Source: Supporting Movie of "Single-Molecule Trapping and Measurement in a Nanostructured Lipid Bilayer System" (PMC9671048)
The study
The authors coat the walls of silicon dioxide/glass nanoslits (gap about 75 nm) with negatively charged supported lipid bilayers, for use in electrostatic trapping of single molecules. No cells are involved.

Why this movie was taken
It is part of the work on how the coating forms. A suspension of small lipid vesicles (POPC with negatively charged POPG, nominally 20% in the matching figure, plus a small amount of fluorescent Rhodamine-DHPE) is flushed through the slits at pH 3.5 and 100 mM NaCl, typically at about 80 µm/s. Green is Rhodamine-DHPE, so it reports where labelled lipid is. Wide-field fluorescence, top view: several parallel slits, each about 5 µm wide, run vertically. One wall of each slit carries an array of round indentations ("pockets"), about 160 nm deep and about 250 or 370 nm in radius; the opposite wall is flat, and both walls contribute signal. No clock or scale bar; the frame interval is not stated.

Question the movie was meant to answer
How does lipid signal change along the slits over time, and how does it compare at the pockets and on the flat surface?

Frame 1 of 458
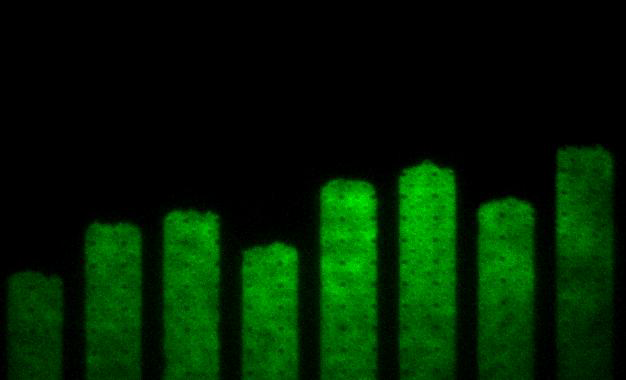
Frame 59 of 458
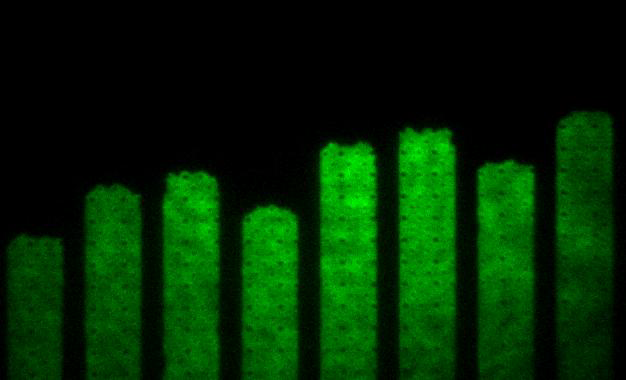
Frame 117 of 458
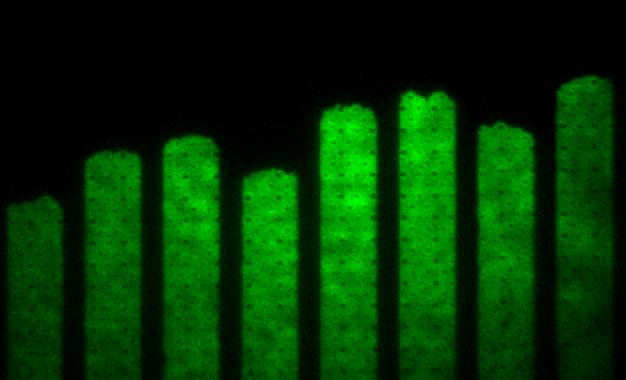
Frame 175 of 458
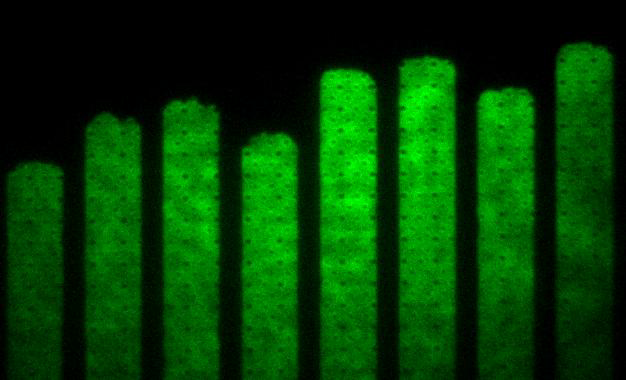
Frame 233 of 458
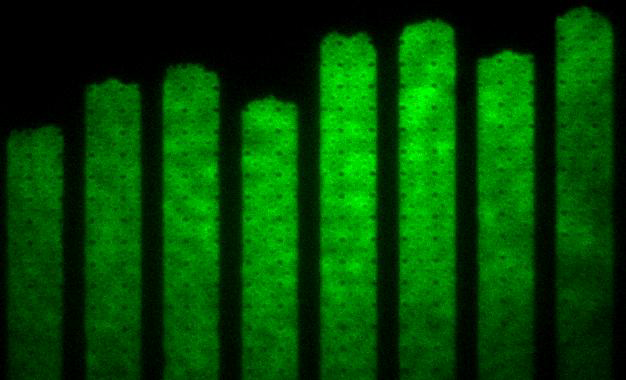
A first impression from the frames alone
The front stays smooth even though it coats by capture, as expected if vesicles arrive from behind it. Seen: notches and bulges of about half a micrometre to a micrometre keep appearing, but none grows into a finger over roughly 24 µm of advance. Notch bases stall and then outrun the neighbouring edge. Established: transport-limited growth fed from the bare side is unstable, because tips capture first. When material arrives through the finished side, the lagging parts lie closest to the supply, so the front is stabilised. Inference: vesicles pass over finished bilayer and are consumed where bare silica begins, so each recess is fed first. This explains smoothing, a sharp edge and no detectable lipid ahead together, without needing line tension. Line tension or bilayer sliding could also heal the edge.

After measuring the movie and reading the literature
Parts of a creeping lipid edge share supply
In one movie of a lipid coating creeping along eight narrow slits, the ragged edge never grew fingers, and when one part stuck the rest of the edge usually sped up slightly, so the coated area grew more steadily than independently growing parts would allow.

What cannot be tested comes first. The movie has no flow reversal, no vesicle washout and no bleached stripe, so the route by which lipid reaches the front is open. Black level is clipped to zero, so lipid ahead of the front could be hidden.

The observation itself holds. In 8 of 8 slits the coating creeps at about 22 nm/s and no finger forms. Roughness stays near 0.13 um. The deepest recess is 1.3 um, and the longest of 101 recess episodes lasts 23 frames. In slit 6 a notch base sticks while two lobes advance; then the base leaps while the lobes almost stop.

Catching up does not identify a cause, because any edge of constant roughness must do it. I asked instead whether parts of an edge grow independently. At short lags the mean position wanders less than the longest shape modes in 8 of 8 slits (pooled ratio 0.18-0.38), where independent growth gives 1.03-2.07, including on a pocket lattice. In 21 of 31 local stalls the rest of the front ran faster than usual, against 11% in the random-disorder simulation. So edges within a slit partly share a budget, while positions in different slits are uncorrelated.

Sharing is incomplete. The whole front slowed in 23 of 31 stalls, slit 3 goes the other way on average, and with trimmed sides and linear detrending one or two slits exceed 1 at long lags. No simulated sharing rule fits the velocity correlations well.

This supports the reader's premise of limited supply, but not that vesicles set it. At the stated concentration and flow, only about 11% of delivered lipid is needed. In-plane bilayer flow would share area naturally; that is inference, since no sheet motion is visible.

Line tension cannot be dismissed. Relaxation scales as wavenumber to about 1.99 (1.6-2.4) over modes 1-4, steeper than the linear law assumed here for diffusive feeding. Modes 2-6 and a regression point the other way, so this is a lean. Part of the raggedness carries the pocket lattice.

The paper calls the migration steady and draws wavy edges without analysing them in the passages read. The nearest front opened, PMC11869362, moves about 60 times faster after vesicles have adsorbed. What is new is modest: edge statistics and partial sharing, from one movie of one device.

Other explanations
1. Vesicle capture from behind (the reader's), about 30%. For: limited, shared supply; the |k| regression. Against: the nominal 0.25 mg/mL at 80 um/s delivers about nine times the lipid used (11% used), so vesicles limit the front only if most are lost upstream; relaxation steeper than k^1 in modes 1-4 and 1-6. Inference: vesicles missed at a stalled tip are swept downstream.
2. In-plane flow of the bilayer, about 45%. For: area sharing follows naturally. Against: no sheet motion seen; texture is fixed in the lab frame (0.46-0.74 at zero speed, mostly 0.07-0.2 at front speed), though lighting and lipid diffusion could hide it.
3. Independent local (Eden/KPZ-like) growth, where fingers are never expected, about 5% as sole cause. Against: ratios and stalls; slope-squared coefficient about -0.03 to -0.24, not the positive value of normal growth.
4. Line tension or other curvature healing alone: does not explain sharing; likely a component (about 60%).
5. Pocket pinning makes the notches: partial (13% of shape variance). Large-pocket centres are not delayed on average (0.03 frame, null 0.14 +- 0.18). A regular or irregular lattice null does not reproduce the steady mean (1.03-2.29).
6. Artefact: two thresholds and two margins agree in direction; clipping affects only the claim about lipid ahead.

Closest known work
Nearest opened, besides the source: PMC11869362 (passages): supported-bilayer fronts crossing silica at 1.4 um/s planar and 4.6 um/s on nanowires, after vesicles have already adsorbed; discusses the energy cost of the patch rim. Same: a moving bilayer front with edge energy. Differs: about 60 times faster on planar silica, vesicles ahead, no edge-shape statistics in passages read. PMC9671048 (source, opened): same fronts, no stability analysis. PMC9097520 (passages): edge stability of lipid and polymer patches; not a fed front. Abstract only: PMC5102442 (ruptures in spreading double bilayers), PMC4964332 (kinetic roughening of a biological interface). Shear-driven bilayers and lipid spreading in nanochannels are from memory only; no open paper found. Left as new: edge statistics of a fed bilayer front and partial sharing of advance across one slit.

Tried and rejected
Two other edge thresholds (flat 50%, own 75%) failed, with absurd roughness of 0.66-1.14 um. Moving-texture test for sheet sliding: uninformative. Curvature against |k| regression conflicts with the autocorrelation fit, and simulated mode spectra match the data only roughly. Simulated sharing ranges: a fully global budget over-predicts anticorrelation and local kernels give positive long-range values, so none fits and the range is undetermined. Notches sitting on large pockets: rejected as a general rule. A periodic-pinning explanation of the steady mean was tested and not reproduced. One literature query came after the search limit.

